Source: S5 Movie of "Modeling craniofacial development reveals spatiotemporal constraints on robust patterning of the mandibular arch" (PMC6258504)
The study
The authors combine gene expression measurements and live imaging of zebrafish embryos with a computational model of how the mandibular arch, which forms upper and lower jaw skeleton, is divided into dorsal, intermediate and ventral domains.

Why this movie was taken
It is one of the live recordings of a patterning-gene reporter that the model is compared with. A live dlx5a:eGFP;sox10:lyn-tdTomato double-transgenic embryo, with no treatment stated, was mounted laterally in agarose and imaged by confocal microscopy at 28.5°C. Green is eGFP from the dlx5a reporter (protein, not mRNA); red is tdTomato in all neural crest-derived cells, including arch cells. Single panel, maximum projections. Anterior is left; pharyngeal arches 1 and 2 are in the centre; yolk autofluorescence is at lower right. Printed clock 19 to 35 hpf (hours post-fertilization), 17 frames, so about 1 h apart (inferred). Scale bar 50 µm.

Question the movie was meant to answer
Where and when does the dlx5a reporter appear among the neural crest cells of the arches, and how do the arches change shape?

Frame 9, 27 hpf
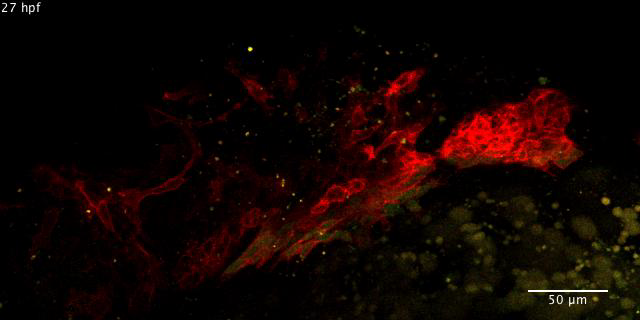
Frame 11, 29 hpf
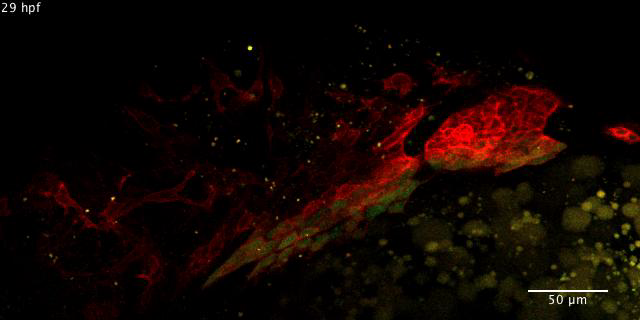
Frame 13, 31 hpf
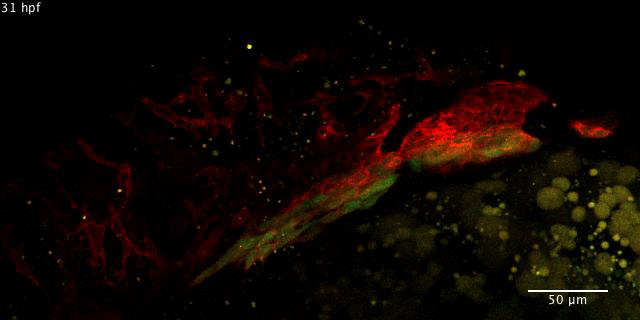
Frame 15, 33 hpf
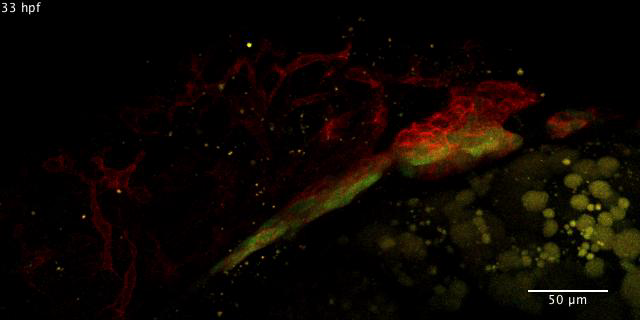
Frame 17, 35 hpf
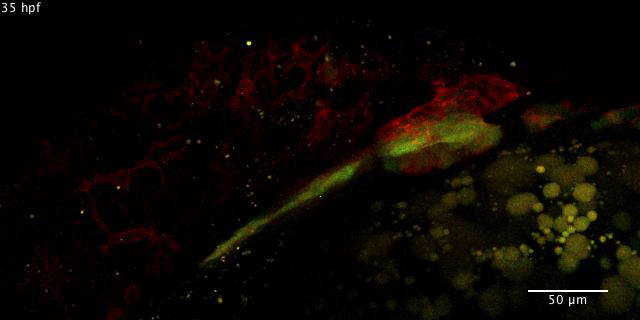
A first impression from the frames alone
A ventral crest layer with weak dlx5a reporter emerges and deepens below the arch 2 band. Seen: at first eGFP hugs the ventral margin of arch 2. From about 31 hpf a membrane-labelled fringe with much weaker eGFP lies below the band and deepens to 35 hpf, so the brightest band ends up internal. Established: Hand2 restrains dlx genes in the most ventral crest. Inference: because eGFP persists, cells that had expressed strongly should stay bright even after repression. The fringe is therefore more likely to be cells that never expressed strongly, diluted by growth, or newly arrived or rotated into view, than bright cells switching off. That separates a growth or arrival origin from simple repression in place.

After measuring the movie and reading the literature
Arch's underside appears below bright reporter band
In one live zebrafish embryo, a dim strip of crest tissue appears below the bright dlx5a-reporter band of the second arch and deepens from about 31 to 35 hours, most likely because the arch rolls and shows deeper, more ventral tissue, which was not directly tested.

What could not be tested comes first. This is one embryo and one arch. There are no z-slices at 31-35 hpf, no embryo carries both reporters, and cells cannot be tracked at this resolution. The strip's existence is seen; its depth, identity and origin are inferred.

In each pharyngeal arch, cells nearest the yolk become ventral (hand2) and those above intermediate (dlx5a). Hand2 restricts Dlx genes ventrally (stated in PMC3691169, a check, and PMC4825933).

The strip is real in arch 2. At 27-30 hpf the bright band reaches the arch's lower edge, leaving a 2.5-3.2 µm blur. At 31-35 hpf the strip below it deepens in 5 of 5 frames: 3.8, 5.7, 8.2, 12.0, 13.9 µm. A second segmentation agrees, the red threshold matters little, and a red shoulder shows tissue rather than glow alone. Arch 1 has none: 1-2 px at 32-35 hpf.

The first reader missed that the strip is dim in red too, and that its green increases, 15 to 29 grey levels; green per red is about half the band's. Rising signal disfavours both switching-off and dilution.

Does the arch gain tissue? It depends on the landmark. From the notch behind arch 2, the bottom moves away, 33 to 45 px, after 31 hpf; but at 28 hpf it was already 43 px. Total projected depth is flat, 68-76 px at 30-35 hpf, while the distance from arch top to band edge shrinks from 66-68 to 49 px. So the band shifts dorsally across an arch of constant projected depth. A rolling arch predicts this. Repression in place also would, but then the strip should not brighten. Net growth is the poorer fit.

The movie's caption, read after the pixel check, says the arches in this embryo 'undergo a pronounced compaction and rotation at later time points'. In the same frames the arch 1 band narrows from 35 to 18 px and tilts by 4 degrees. I therefore favour rolling, at about 60%, exposing the ventral face. HCR at 32 hpf and the hand2 movie make a hand2 identity plausible; my attempt to measure the hand2 layer failed.

Against this: arch 1 moves in the same frames without a strip, the roll was not measured in three dimensions, and published slices at 30 hpf show high reporter at the ventral edge.

The paper shows the strip in Fig 3S,T without comment. What remains new is a small description. Slices at 31-35 hpf in an embryo with both reporters would settle it.

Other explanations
1) Local growth or arrival of a reporter-low layer as main cause, about 12%. For: fringe depth rises in 5 of 5 frames; arch cell number roughly doubles at 22-36 hpf, about 90% by division (mandibular model data); PMC3691169 reports ventral-specific proliferation. Measured from the notch behind arch 2, the arch bottom moves 33 to 45 px while the band edge stays at 24-27 px at 31-35 hpf. Against: total arch depth is flat, and from 28 hpf the notch-to-bottom distance is hardly changed (43 to 45 px).
2) Repression in place (ventral cells lose signal), about 13%. For: over the longer window 27-30 to 35 hpf the band edge withdraws from 30-38 to 24 px below the notch, and from 66-68 to 49 px below the arch top; at 30 hpf the ventral margin was as bright as the band. Against: fringe green rises, not falls; stable eGFP should persist, and the authors say it perdures ventrally.
3) Same expression as the band, only attenuated by depth or haze, about 12%. For: both channels dim. Against: lower green/red, not calibrated for wavelength.
4) Band blur alone: about 3%; contradicted by the red shoulder.
5) 'Diluted by growth': not supported, since green per area and per red both rise.

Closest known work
Nearest: PMC6258504 (source; opened, keyword passages): same movie, rotation, perdurance and ventral hand2 domain reported. What is left as new is only the arch 2 fringe itself, its timing and depth, and its absence in arch 1. PMC3691169 (opened, passages): hand2 restricts Dlx genes from ventral expression; ventral-specific proliferation and DV extension at 24-32 hpf; arch 2 moves anteriorly, apparently passively. No dlx5a reporter layer. PMC4825933 (opened, passages): Hand2 normally restricts Dlx expression into the ventral-most arches; in situ at 36 hpf, no live reporter in passages read. PMC4109847 (opened, passages): hand2 ventral-most, dlx genes ventral-intermediate; no such live layer. Zebrafish 'hand2 and Dlx genes' and mouse Hand2-Dlx5/6 papers recalled from memory were not found in the open search: leads only.

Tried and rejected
Stage drift (landmark moves 2 and 6 px). Blur as sole cause. My first draft claimed tissue was 'added below a nearly fixed band edge'; this depended on the notch baseline after 31 hpf and is withdrawn, because total arch depth is flat and the band edge moves dorsally against the arch top. First profile script sampled different places along the arch per frame, so it is used only for the 35 hpf shoulder. A check arch area and whole depth were clipped by the box and not used. Hand2 layer depth could not be separated from non-arch green. Arch-1 widths at frames 9-11 catch only part of the band; early arch-1 axes in a check are also poor. The debris spot near arch 2 was found inconsistently at frames 9-10 and not used as a landmark. Arch-2 red is partly clipped early. Searches found no description of the fringe.

